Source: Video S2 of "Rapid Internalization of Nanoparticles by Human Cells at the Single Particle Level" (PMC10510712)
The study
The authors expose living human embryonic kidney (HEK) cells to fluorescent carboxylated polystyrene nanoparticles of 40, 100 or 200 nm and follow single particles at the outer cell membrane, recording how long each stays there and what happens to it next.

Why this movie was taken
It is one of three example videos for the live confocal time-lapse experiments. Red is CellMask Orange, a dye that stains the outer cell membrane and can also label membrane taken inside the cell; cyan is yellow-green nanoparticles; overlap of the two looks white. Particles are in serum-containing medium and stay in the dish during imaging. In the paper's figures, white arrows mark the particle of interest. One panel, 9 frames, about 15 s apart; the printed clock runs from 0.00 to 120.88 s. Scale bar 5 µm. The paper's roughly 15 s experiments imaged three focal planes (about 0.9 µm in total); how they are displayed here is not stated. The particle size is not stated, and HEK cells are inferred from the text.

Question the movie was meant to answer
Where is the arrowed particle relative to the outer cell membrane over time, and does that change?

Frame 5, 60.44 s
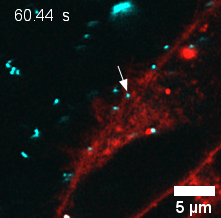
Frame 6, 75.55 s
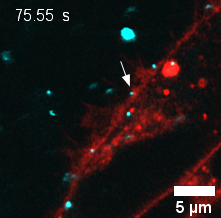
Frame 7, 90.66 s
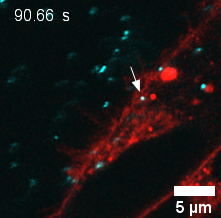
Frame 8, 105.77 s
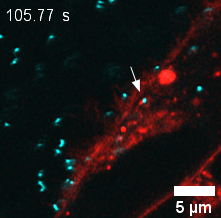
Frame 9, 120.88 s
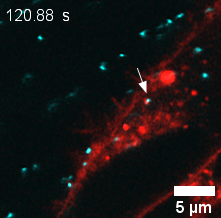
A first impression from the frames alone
A compact CellMask-bright endosome may have passed the arrowed particle just as the particle gained its own CellMask partner. Seen: at 90.66 s a compact CellMask-bright body lies about 1.3 µm from the arrowed particle, which has no distinct partner. At 105.77 s that body is gone from its place, a similar one lies about 5 µm farther toward the tapered end, and a dim, elongated CellMask structure touches the particle on the side facing that end. At 120.88 s the structure is compact, brighter and partly overlaps the particle. A straight line between the two body positions would pass within roughly 0.5 µm of the particle (rough estimate from the contact sheet). Known: endosomes can exchange membrane by fusion, transient contact and tubulation. Inference: the partner may be membrane left by a passing endosome rather than plasma membrane internalised with the particle. The simpler alternative is that the particle's own vesicle became resolvable only once clear of the band. The two bodies are not proven to be the same object.

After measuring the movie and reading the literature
Particle already had membrane stain before the "pass"
In the one event filmed, a nanoparticle entering a cell gains a clear membrane-stained companion, but a fainter stained spot already sat on it while the supposed passing vesicle was still 1.3 µm away, and the authors show and plot this same event as a probable uptake vesicle.

The central test cannot be made here: with 15 s between frames, saturated red and unknown depth, the movie cannot show whether a passing endosome touched this particle or gave it membrane. Everything below concerns one particle in one cell.

When a cell swallows a particle, it should arrive wrapped in former surface membrane. The first reader suggested that the stained membrane beside this one came from a passing endosome instead.

The late frames are largely as described. A compact stained body lies 1.3 µm from the particle at 90.66 s. At 105.77 s it is absent there and a body of similar size is 5.4 µm away. A stained structure now lies 0.44 µm from the particle, then 0.31 µm, moving in the same direction while the cell barely shifts. Bleed-through does not explain it.

The key premise fails. At 90.66 s the particle was probably not bare: a red maximum coincides with it within 0.04 µm. Random positions match that in 0.2-0.8% of draws in 8 of 9 analysis settings, about 2-6% after allowing for eight frames; the strictest setting misses the spot. The authors' line profile of the same frame shows the particle on its own CellMask peak, with a trough before the surface membrane (S11a-b). They describe a structure reaching inward and travelling with the particle, presumably its vesicle, and count 7 of 45 such 100 nm events.

The pass itself is weak. A miss distance as small would occur for 12-21% of directions by chance. The body's apparent earlier steps are at most 1.7 µm per frame from frame 2, and another body lies 1.69 µm from the supposed arrival point. Neither of the two comparable movies shows one; in S3 the particle has no red maximum on it in frames 10-13.

Measurements against my own reading: in frames 8 and 9 the partner is no closer than chance in most settings, so the association rests on one shared step and on contrast; and contrast rises about 2.5-fold from frame 7 to 8, which could reflect separation from the band, better focus, or later fusion with a stained endosome. Endosomes do exchange cargo by brief contact (PMC9359993).

I put own-vesicle membrane at about 70% (inferred) and donation by this body at about 3%. The partner is already published; only the unsupported pass would be new. The S11 caption cites Videos S1-S3 for cases lacking a stained structure, although S11a appears to be the S2 event.

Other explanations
1. A pre-existing stained endosome met or fused with the particle's vesicle, whether or not it was the frame-7 body. For: brightening from frame 7 to 8, elongated shape, several stained bodies nearby. Against: stain already present before the encounter. About 15%.

2. The frame-7 body passed and left membrane behind (first reader). For: 5.4 µm in 15 s (0.36 µm/s) is an ordinary transport speed; body sizes match; the path misses by only 0.47-0.77 µm. Against: a miss this small arises by chance in 12-21% of directions; stain already on the particle; step at least three times its earlier ones; nearer candidate body; no loss of area (19 to 21 px, though saturation makes donation unmeasurable); depth unknown. About 3%.

3. Chance overlap: band texture in frame 7 and an unrelated vesicle in frames 8-9. For: partner distance in frames 8-9 is chance-compatible; frame-7 result is about 2-6% after correction. Against: co-movement, high partner contrast, authors' profile. About 12%.

4. Bleed-through or drift: not supported by the controls.

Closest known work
Nearest: PMC10510712 (source; opened): same event in S11a-b, read as the endocytic vesicle. Left as new: only the proposed pass by a second body, which is not established.

PMC9359993 (opened at selected passages): kiss-and-run of Rab5 and Rab11 vesicles with SNX1 sorting endosomes in worms and HeLa cells, with cargo flow. Same: transient endosome contact and exchange. Differs: named markers, residence times resolved in seconds, no stain appearing on a newly entered nanoparticle.

PMC5546484 and PMC12590531: search hits only, not opened.

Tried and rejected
Bleed-through: rejected (3-7 grey levels).
Whole-cell drift between frames 7 and 9: rejected (about 0.5 px or less).
Stain loss by the body: area 19, 21, 25 px in frames 7, 8, 9, but saturation blocks a real test.
Body linking: ambiguous at 15 s.
Chance of the near pass: 12-21%.
Frame-7 spot: holds in 8 of 9 settings, fails in 1.
My first draft said the S3 particle stays at the band; measurement shows it 2.8-7.8 px from the nearest red maximum in frames 10-13.
Fast movies: not usable.
Four literature searches gave nothing specific.

